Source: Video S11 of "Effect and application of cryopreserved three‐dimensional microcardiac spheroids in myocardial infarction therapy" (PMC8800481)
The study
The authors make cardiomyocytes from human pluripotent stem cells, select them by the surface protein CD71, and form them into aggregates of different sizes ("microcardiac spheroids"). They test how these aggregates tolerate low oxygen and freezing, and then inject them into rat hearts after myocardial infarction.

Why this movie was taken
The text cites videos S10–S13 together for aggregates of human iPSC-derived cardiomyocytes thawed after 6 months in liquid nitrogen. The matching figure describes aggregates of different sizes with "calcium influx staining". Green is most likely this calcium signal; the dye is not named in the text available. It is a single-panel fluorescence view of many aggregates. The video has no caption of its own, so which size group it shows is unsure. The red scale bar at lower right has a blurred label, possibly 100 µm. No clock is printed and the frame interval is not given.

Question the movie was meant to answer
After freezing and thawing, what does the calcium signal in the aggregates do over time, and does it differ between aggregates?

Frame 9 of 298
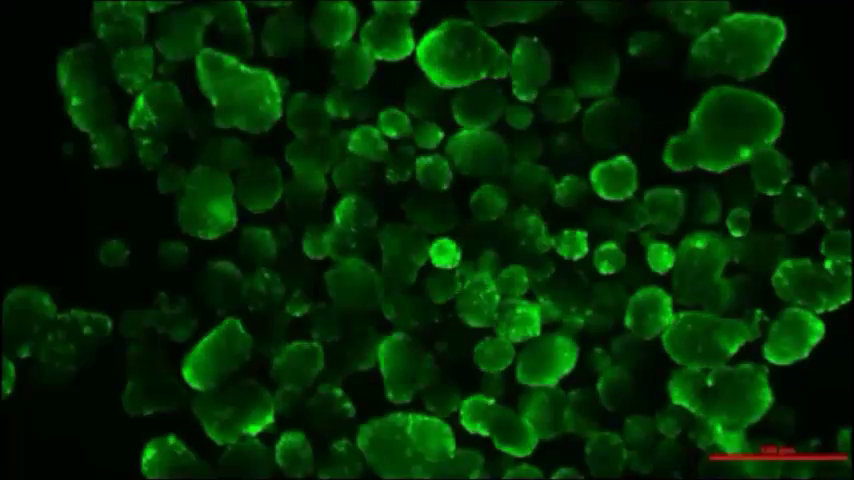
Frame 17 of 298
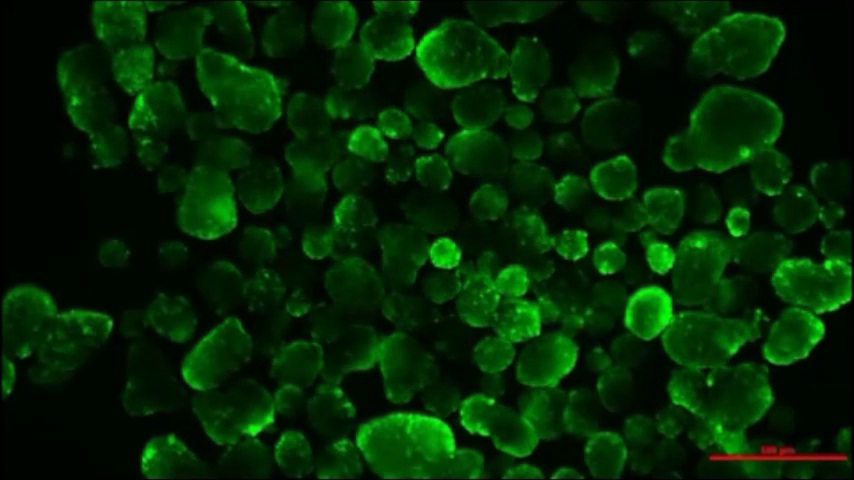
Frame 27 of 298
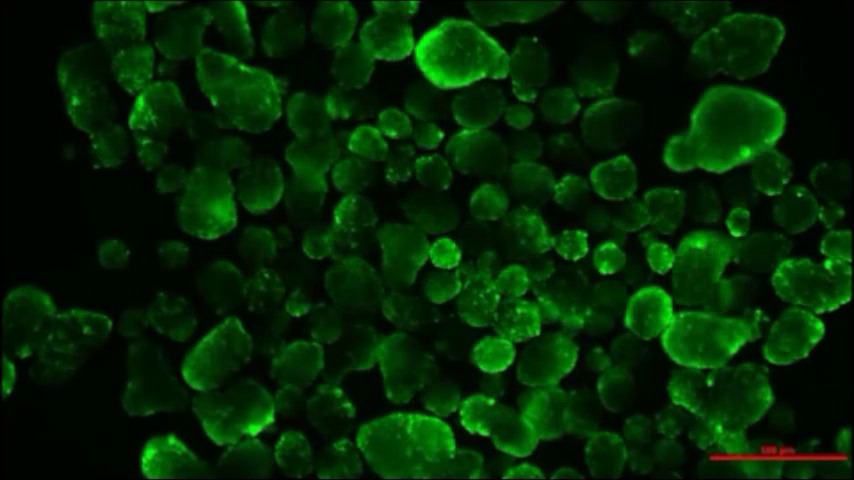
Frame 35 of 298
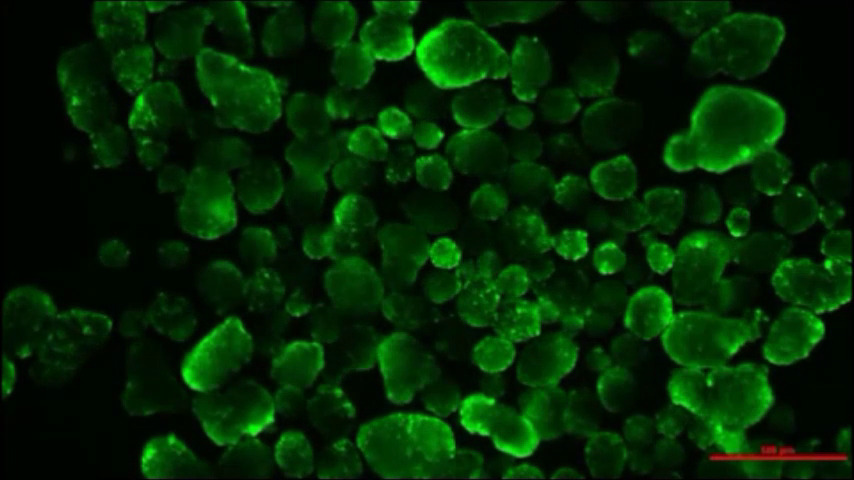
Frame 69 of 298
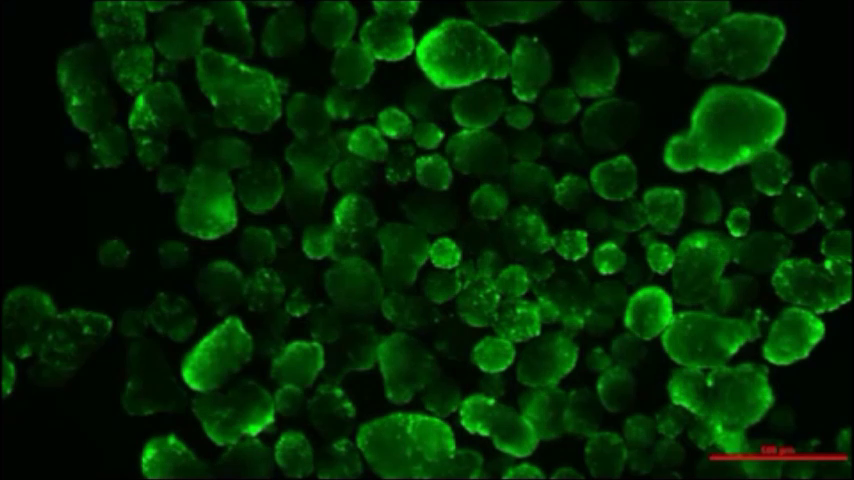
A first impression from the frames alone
The bean-shaped body follows its small neighbour by about one image on most cycles, which looks like one-to-one locking with a long delay. Seen in frames: the small body is bright near frames 17, 51, 85, 119, 153, 187, 221 and 255, and the bean-shaped body is brighter near 26, 60, 94, 128, 162, 196 and 230. In the last flare the order is just before or together. The lag is about a fifth of a cycle and changes little over most of the movie, unlike the sliding lag between the round and elongated bodies. Established knowledge: well-coupled cardiac tissue conducts across such short distances in a very small part of a beat. Inference: if linked, the contact is weak, with slow electrotonic, mechanical or diffusible entrainment. Two nearly equal independent rates would look the same.

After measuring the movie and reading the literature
Neighbouring heart-cell balls drift, not visibly locked
Two neighbouring balls of thawed human heart cells flash calcium about one image apart for nine beats, but the gap shrinks steadily, which fits two balls keeping their own slightly different rates better than one driving the other at a fixed delay.

What could not be tested comes first: nobody paced, separated or uncoupled these aggregates, the movie holds nine beats, and 0 of 5 other movies opened shows calcium in several aggregates. The cause is therefore inferred.

Each thawed aggregate of human heart cells that beats in this field flashes calcium rhythmically. The first reader saw a bean-shaped aggregate follow its small left neighbour by about one image and suspected one-to-one locking with a long, stable delay. The movie contains only 46 distinct images in 298 frames, so I measured in images.

The order is real: 9 of 9 small-body flashes are followed by a bean flash. The stability is not. The onset lag falls from 1.39 to 0.81 images, at -0.066 +/- 0.005 per beat, with no sign of levelling off. None of 24 simulated fixed-lag pairs gave a slope steeper than -0.018, though these assumed one pulse shape. Without fitting, images 13 and 44 catch the small body at nearly the same point of its flash, while the bean goes from its foot to near its peak. Coarse sampling rounded a sliding lag to one image.

Is such a near-match unusual? Of 3,746 pairs of beating regions too far apart to touch, 403 (10.8%) keep their lag as steadily or better; 11 of 76 do with the small body and 10 of 76 with the bean. The pair is closer than most, but with several neighbours each, one such match is expected.

Some measurements go the other way. Adjacent regions hold a steady non-zero lag more often than others, 16 of 140 against 210 of 4,045, and share periods more than shuffled ones (p=0.001). Split bodies and overlapping blur may explain this, but I did not show that they do. I also first read the bean's early brightening at its lower edge as evidence against a driver at the contact; after subtracting neighbouring signals the lead is inconsistent, so it counts for neither side.

For this one pair, two self-paced aggregates with rates 1-2% apart is the best explanation, about 75%. Weak pulling without locking remains possible; a fixed-delay lock is unlikely.

The paper shows what appears to be this field as a still in Figure 1F, and its text, supplementary legends and the notes read report no timing between aggregates. PMC8313529 already describes human cardiac spheroids beating independently until mechanically coupled. What remains is one more example of it, seen by calcium after thawing.

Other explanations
(1) One-to-one locking with a long fixed delay (about 5%). For: 9 of 9 beats matched, small first in 9 of 9. Against: lag falls 40-50%; 0 of 24 fixed-lag simulations gave so steep a slope. A locked pair whose delay slowly shortens would escape this test.
(2) Weak coupling: rate pulling without locking, or locking still being approached (about 17%). For: field-wide excess of steady adjacent regions, 16 of 140 against 210 of 4,045, and of shared periods, p=0.001. Against: slip is linear, and 403 of 3,746 far pairs do as well without contact. Untested without intervention.
(3) Artefact of sampling or bleed-through as the cause of the lag itself (about 3%). Against: the two bodies differ inside the same image, and a body nearby does not flash. Coarse sampling does explain why the eye saw a constant one-image delay: a shift of 1.4 to 0.8 rounds to one.

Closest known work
Nearest, PMC8313529 (opened, passages): two human cardiac spheroids not in contact beat at their own rates (0.86 and 1.54 Hz), one overtaking the other repeatedly, and synchronise when compressed between plates; it also cites synchrony after direct contact of cells and clusters. Same: separate spheroids run at their own rates. Different: motion rather than calcium, large rate difference, not thawed. PMC7854667 (opened, passages): fused iPSC cardiac spheroids conduct calcium together, with delays across scarred regions; different: truly joined tissue. PMC517946 (abstract only): two independently beating rat myocytes joined through microchannels. Left as new: only that the same independent pacing is seen by calcium in this one thawed pair, a new example and not a new phenomenon.

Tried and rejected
Start of the bean's flash away from the contact: dropped, because correcting for neighbouring light removed a consistent lead. Background strip as bleed-through control: unstable, with one meaningless value (-68.5) in beat 5, so not used. The region behind the bean gave scattered values (-0.15 to 0.81). Hand-picked distant pairs: replaced by counts over all far pairs, because some of them drift (small to lower-left body 3.24 to 3.78). Half-rise crossings: same trend, but rough. Scripts failed in checks and partly 13, redone in 5 and 17. Searches for older chick aggregate-pair papers found nothing relevant.

